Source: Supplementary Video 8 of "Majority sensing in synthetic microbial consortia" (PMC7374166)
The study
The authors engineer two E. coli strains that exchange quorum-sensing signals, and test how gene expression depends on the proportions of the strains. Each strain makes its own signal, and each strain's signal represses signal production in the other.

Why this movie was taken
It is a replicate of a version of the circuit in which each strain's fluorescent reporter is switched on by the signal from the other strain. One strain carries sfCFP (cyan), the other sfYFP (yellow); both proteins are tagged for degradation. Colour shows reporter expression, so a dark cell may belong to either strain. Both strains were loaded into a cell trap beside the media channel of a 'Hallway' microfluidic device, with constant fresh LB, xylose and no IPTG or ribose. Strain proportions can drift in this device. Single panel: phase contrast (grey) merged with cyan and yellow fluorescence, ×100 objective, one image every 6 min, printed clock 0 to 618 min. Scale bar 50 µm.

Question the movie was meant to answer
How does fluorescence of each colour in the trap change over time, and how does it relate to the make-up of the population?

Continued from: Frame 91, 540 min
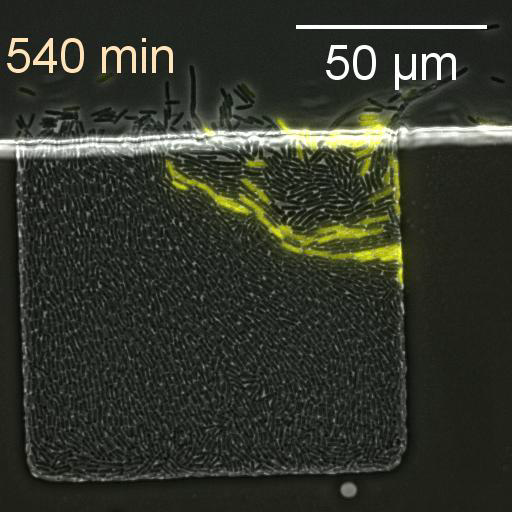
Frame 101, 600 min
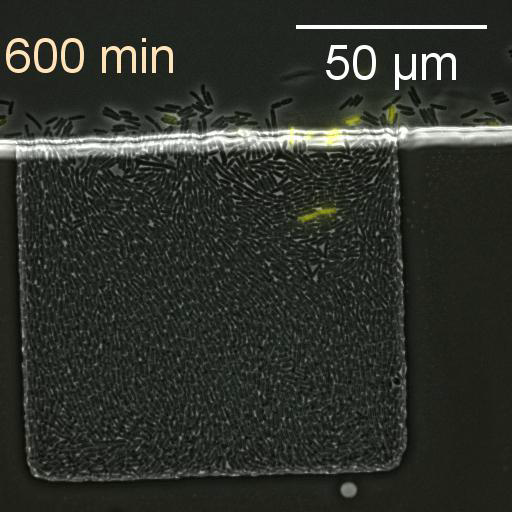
The sfCFP-strain majority has nearly eliminated the sfYFP strain from the trap, taking the consortium close to a monoculture. Growth breaks the drawn-out arm by 552 min. By 558 min the wall root has separated from it and swings outward along the side wall, its lowest cells rising about 4 µm in 12 min, then 6 µm in 6 min. The root is swept out by 564 min, so the balance of growth and loss I suggested at 540 min did not last, and the corner no longer holds that lineage in. sfYFP-expressing area drops from about 9% of the trap at 540 min to 2% at 564 min.

Scattered short files remain along the boundary between outflow and corner community, and most leave toward the mouth. One survives at 600 min, probably where opposing flows nearly cancel: since 588 min it has shifted about 6 µm toward mid-trap with little outward movement. A few dim cells persist at the mouth.

The survivors still express sfYFP, so the majority's signal presumably persists, and the falling total mainly reflects lost cells. The majority stays dark, as expected without its partner's inducing signal.

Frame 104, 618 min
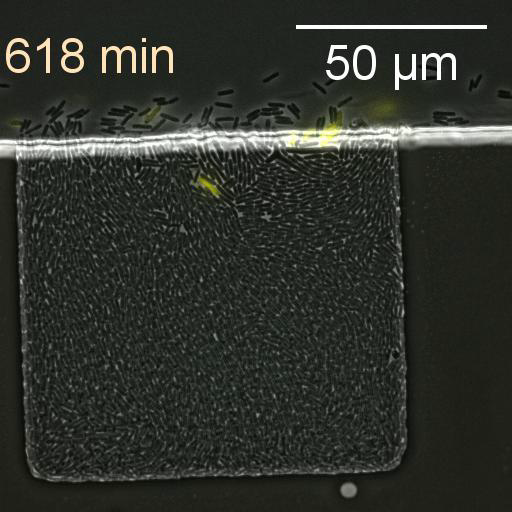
The sfCFP-strain majority is clearing the last sfYFP file from the trap interior, leaving a near-monoculture. The file breaks into two short pieces by 606 min. The leading piece then enters the main outflow, covering about 27 µm in 6 min to reach the mouth, and is gone from the trap by 618 min. The other follows at about 13 µm per 6 min and ends roughly 12 µm from the exit. The balance of opposing flows that I proposed held this file was therefore short-lived.

A small sfYFP cluster stays at the mouth, some of it now clearly bright, so this foothold is firmer than the "few dim cells" I described. From there it could reseed only if its cells moved inward.

Surviving cells still report the majority's signal, and the majority stays dark, presumably because its inducing partner is nearly gone. Overall, each reporter tracks the partner's signal, so the abundant strain becomes invisible while the vanishing minority shines.

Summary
Two *E. coli* strains repress each other's signal production, and each one's reporter reads its partner's signal. At 0 min sfCFP shows its strain filling the centre and most of the back, about three-quarters of the trap, presumably induced by dark sfYFP-strain cells nearer the mouth and sides. Growth from the back expels most of those cells by 36 min. sfCFP then fades in place, halving about every 13-14 min, faster than dilution by growth should allow, and is almost gone by 192 min. sfYFP appears around 72 min and brightens severalfold by 258 min, consistent with the toggle flipping to the sfCFP strain's signal.

Mechanics then decide where and when the sfYFP strain is lost. Its lineages keep a hold in one back corner, but dark cells pinch the wall file by 348 min, open a gap at 384 min and break it finally by 402 min. They also lift the founders off the back, leaving them about 31 µm out by 468 min. The wall root is swept out by 564 min. At 618 min the trap holds nearly only dark, presumably sfCFP-strain cells, with one short bright piece inside and a small sfYFP cluster at the mouth.

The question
SfCFP falls from widespread at 0 min to almost nothing by 192 min, while its strain's share rises. sfYFP-expressing area grows to roughly a fifth of the trap at 348 min, falls to about a tenth by 414 min, and is below 1% at 618 min; packed cells stay bright through about 516 min as that area shrinks. The abundant strain therefore goes dark while the shrinking minority shines: brightness per cell reports the partner's signal, and total fluorescence also depends on how many responders remain.

The movie answers the first half clearly and the second partly. Dark cells' identity is inferred from lineage and later expression, so true strain ratios cannot be counted, and one trap cannot separate a threshold set by strain ratio from the toggle's memory. The movie's published description mentions loss of the cyan strain; the lineages here instead point to loss of the sfYFP strain.

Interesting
1. Position matters, but growth or shape may matter too. The sfYFP strain is lost once dark cells grow beneath it. Yet in two companion replicates it also nearly vanishes after holding a broad stretch of the back, so position alone is unlikely to explain the outcome. In simulated two-strain monolayers, aligned columns blunt growth-rate differences, and a strain whose cells turn more readily can displace the other by invading its columns sideways [PMC8489724]. Confidence is moderate. Swap the starting positions, and compare growth rates and cell lengths with constitutive strain markers.

2. Loosely packed cells in the mouth corner show dim sfYFP while packed lineages stay bright (468 min). This could reflect local signal washout, with faster growth or poorer retention as alternatives. Confidence is moderate. Vary the channel flow, add purified signal, and include a constitutive control.

3. sfCFP returns briefly beside the channel: a corner cluster brightens from about 126 to 174 min as sfCFP fades elsewhere, and corner cells glow faintly at about 492-528 min. The toggle may be locally relieved there, but a companion replicate shows faint sfCFP at the mouth far from any sfYFP cells, so basal expression with better oxygen may suffice for the faint signal. Confidence is low. Compare a constitutive sfCFP strain, and a sfYFP strain unable to make signal.

